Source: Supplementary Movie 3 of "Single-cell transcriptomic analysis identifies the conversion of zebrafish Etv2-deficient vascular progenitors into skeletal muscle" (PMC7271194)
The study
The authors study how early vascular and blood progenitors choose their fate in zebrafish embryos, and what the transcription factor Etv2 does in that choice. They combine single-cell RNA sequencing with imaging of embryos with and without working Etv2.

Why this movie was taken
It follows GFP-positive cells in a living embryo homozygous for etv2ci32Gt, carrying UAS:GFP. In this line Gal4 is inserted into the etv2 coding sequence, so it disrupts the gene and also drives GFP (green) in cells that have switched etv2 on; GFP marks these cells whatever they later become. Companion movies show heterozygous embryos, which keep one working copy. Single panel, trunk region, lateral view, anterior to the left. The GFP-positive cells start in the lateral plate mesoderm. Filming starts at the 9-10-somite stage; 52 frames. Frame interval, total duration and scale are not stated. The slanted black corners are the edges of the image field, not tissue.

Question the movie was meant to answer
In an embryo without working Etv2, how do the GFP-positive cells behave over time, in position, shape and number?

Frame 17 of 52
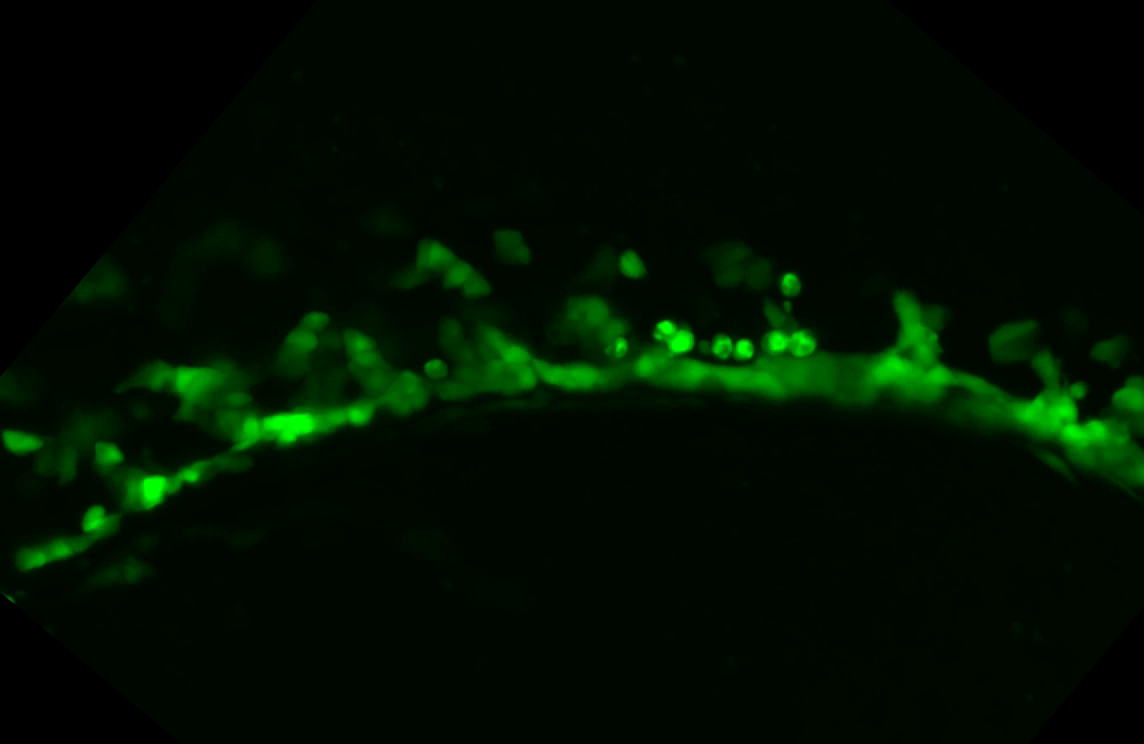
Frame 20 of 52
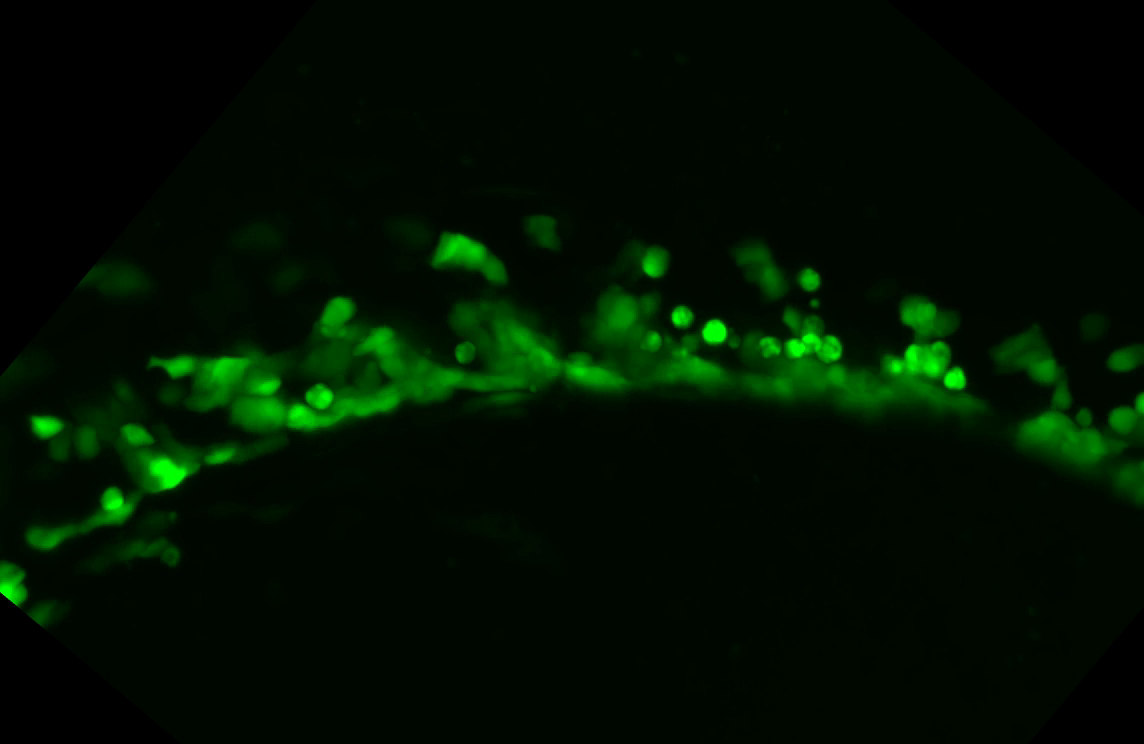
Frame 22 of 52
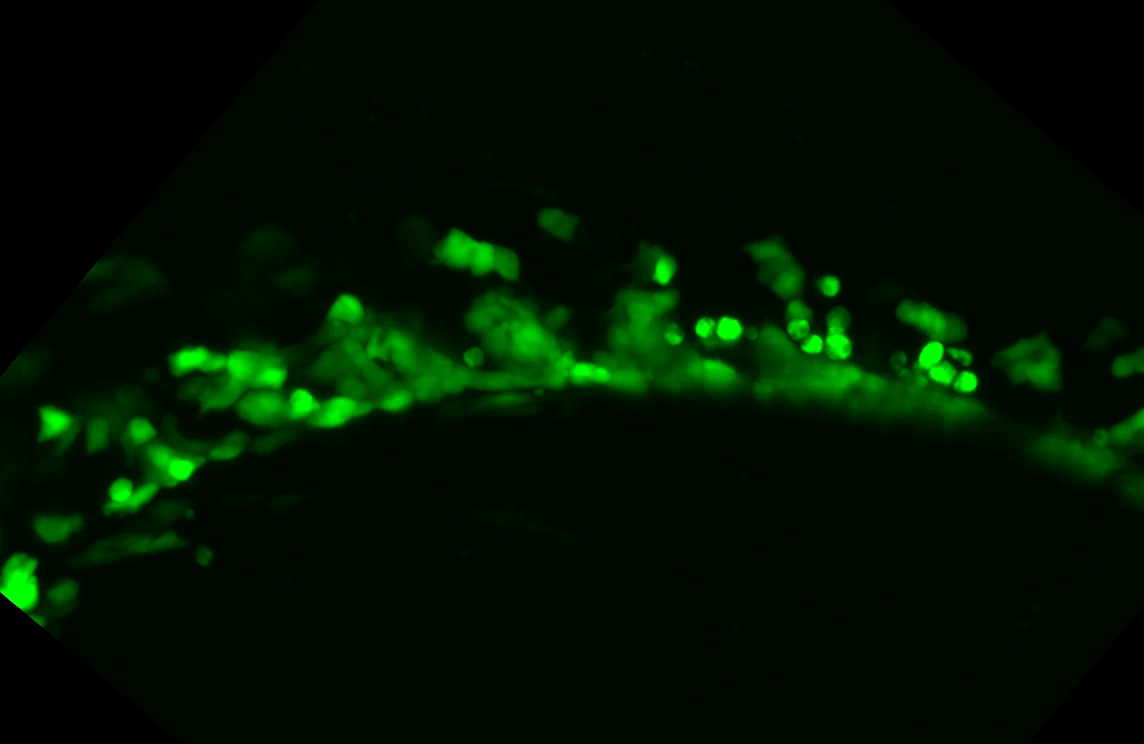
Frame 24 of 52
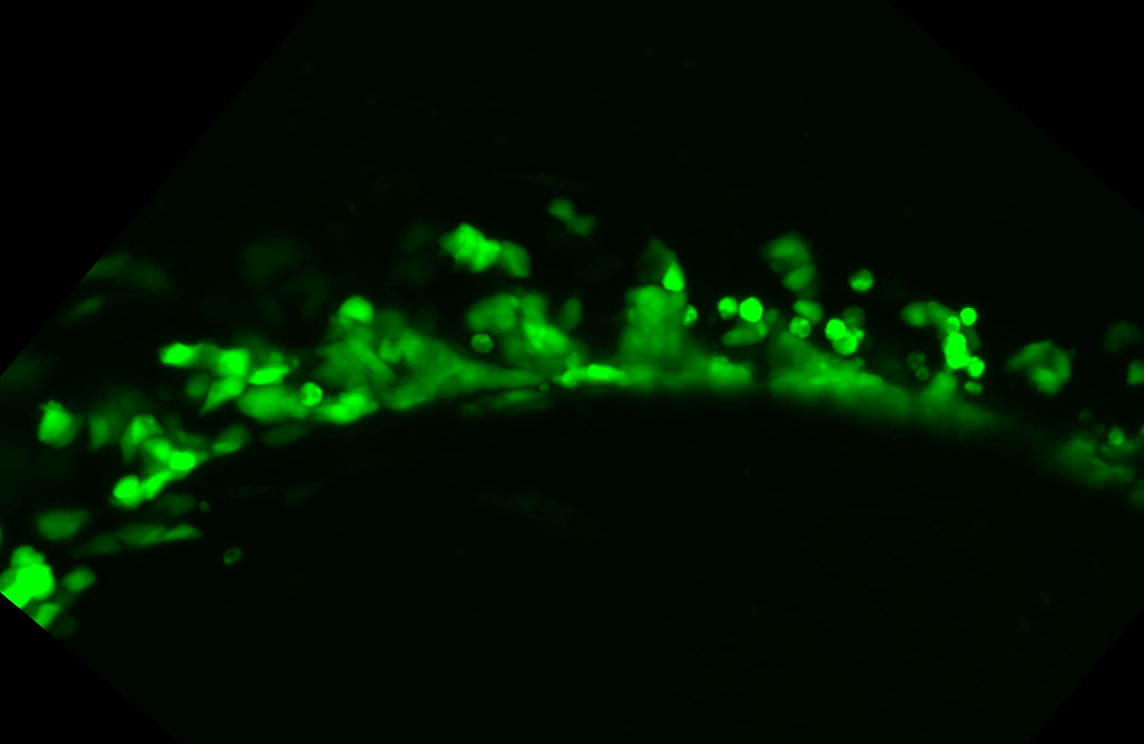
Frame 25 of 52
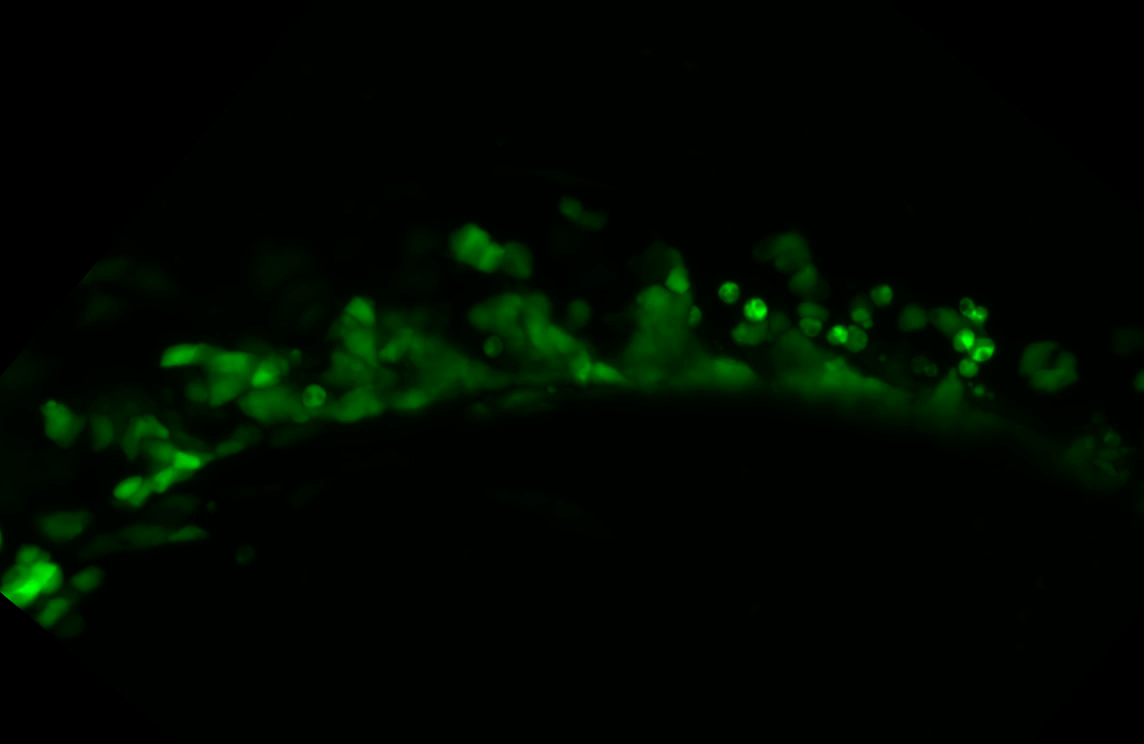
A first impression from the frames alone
Progenitors without Etv2 elongate into aligned, muscle-fibre-like cells. Seen: irregular, protrusive cells dorsal to the anterior stripe (frames 17-25) become slender, parallel spindles (33-40), then long tapered fibres along the trunk axis (45-52). More dorsal rounded and spindle cells draw out the same way. No vessel cord forms. Inference: part of the population that switched on the etv2 locus enters skeletal muscle, so Etv2 may normally suppress a paraxial programme as well as promote endothelium. Shape and alignment are the only evidence here; stretched mesenchyme is an alternative.

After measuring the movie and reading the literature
Would-be vessel cells become muscle without Etv2
In zebrafish embryos lacking Etv2, some green-marked cells that would normally build vessels stretch into long, parallel muscle fibres; this is real, and it is the published main result of the paper the movie comes from.

What cannot be shown here comes first: the movies carry no muscle marker, only one cell is followed from the stripe to a fibre, and my automatic counts are too crude to compare genotypes by themselves. The identity and the genotype difference rest on the source paper.

Etv2 normally commits lateral mesoderm cells to vessel and blood. In this mutant the locus still drives GFP, so one can see what such cells do without the protein.

The observation holds in 2 of 2 mutant recordings. In Movie 3, blocky, protrusive cells above the anterior stripe (frames 13-25) become parallel spindles by 33-38 and long tapered fibres by 43-52, and no vessel cord forms. Movie 5 ends with similar fibres. Counts of long thin objects rise from 1-5 to 13-16 in Movie 3 and to 8-17 in Movie 5, against 5-7 late in the two heterozygotes. Against this, the overlay shows vessel edges counted and real fibres missed, an earlier count was weak in Movie 5, and alignment did not separate genotypes. In Movie 4, the same embryo as Movie 3, the one arrowed cell leaves the stripe and lengthens from about 30-47 to about 140 pixels. A brightness step at frame 25 precedes elongation and cannot make this shape.

The first reader's inference, that the cells enter skeletal muscle, is supported by the paper. It is the title result, and stills from this movie are printed with myocytes labelled. Fibres stain for fast, not slow, muscle in 10 of 10 mutants each, reporter-positive fibres carry muscle actin in 7 of 8 heterozygotes, and ten mutants averaged 18.5 fibres against 3 in eight heterozygotes. Other alleles repeat it. The reader's refuting condition, equal numbers in siblings, therefore fails, though fibres are not absent from heterozygotes.

That Etv2 'suppresses' muscle is less certain. Overexpression lowers muscle genes, but a referee objected that this does not show repression.

One loose end remains. Faint cells already lie above the stripe in frame 1 and brighten roughly in place, judged by eye, and myod-positive, GFP-positive cells sit at the somite edge by eight somites in heterozygotes. Some fibres might start there; a projected movie cannot tell.

Earlier work points the same way: forced Etv2 converts muscle to endothelium, and Etv2-null mouse cells were noted to raise muscle genes. This is a real, correctly read observation that is already its own paper's central claim; as a new lead its value is low.

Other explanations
1) Stretched mesenchyme, not muscle: about 2%. For: the movies show shape only. Against: F310 10/10 and actc1b 7/8 in separate embryos. 2) Reporter misexpression in ordinary somite muscle: about 5%. For: no clonal tracing. Against: etv2:mCherry marks the same fibres (9/10), and Tg(-2.3 etv2:GFP) marks muscle in y11 mutants but not wild type. 3) Part of the fibres come from cells outside the stripe, e.g. somite-edge cells with low etv2-locus activity: about 20%. For: faint cells are already dorsal of the stripe in frame 1, brighten near where they are, and lie where dorsal fibres later form (judged by eye, not tracked); myod+GFP+ cells are at the somite edge by 8 somites in 11/11 heterozygotes. Against: they may have left the stripe before filming; 1 of 1 followed cell began at the stripe. 4) The bright vessel cord hides fibres in heterozygotes, exaggerating the difference: possible for a few fibres; it does not explain cells seen elongating. 5) Gain step at frame 25: cannot explain shape change.

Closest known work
Nearest: PMC7271194 (opened), the identical finding from the same movie; nothing in the finding is left as new. PMC3708712 (opened, passages): the converse, forced Etv2 turns zebrafish fast muscle into endothelium and lowers myod1; its introduction also notes raised skeletal-muscle genes in Etv2-null EYFP cells of the mouse (Rasmussen et al., not opened). PMC6299140 (opened, passages): loss of SCL in mouse ES cultures expands cardiac/paraxial fates; different gene and system. PMC8370765 (opened, passages): npas4l mutants and etsrp knockdown give ectopic beta-cells of mesodermal origin, citing the source for muscle; different fate. PMC3190385 (tried, not available): its title, seen in a reference list, reports Etv2-deficient progenitors becoming cardiomyocytes.

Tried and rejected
Coherence and median aspect ratio: do not separate genotypes; the stripe itself is coherent. First spindle count: rises in Movie 3 but is weak in Movie 5. Second spindle count: right direction, but the overlay shows false hits on vessel edges and missed fibres, so heterozygote and mutant numbers are not a valid genotype test; the paper's manual count is used for that. Movie 4 outline in frames 50-62: unstable, only early and late plateaus used. Whether all fibres trace to the stripe: a projected single-colour movie cannot settle it.

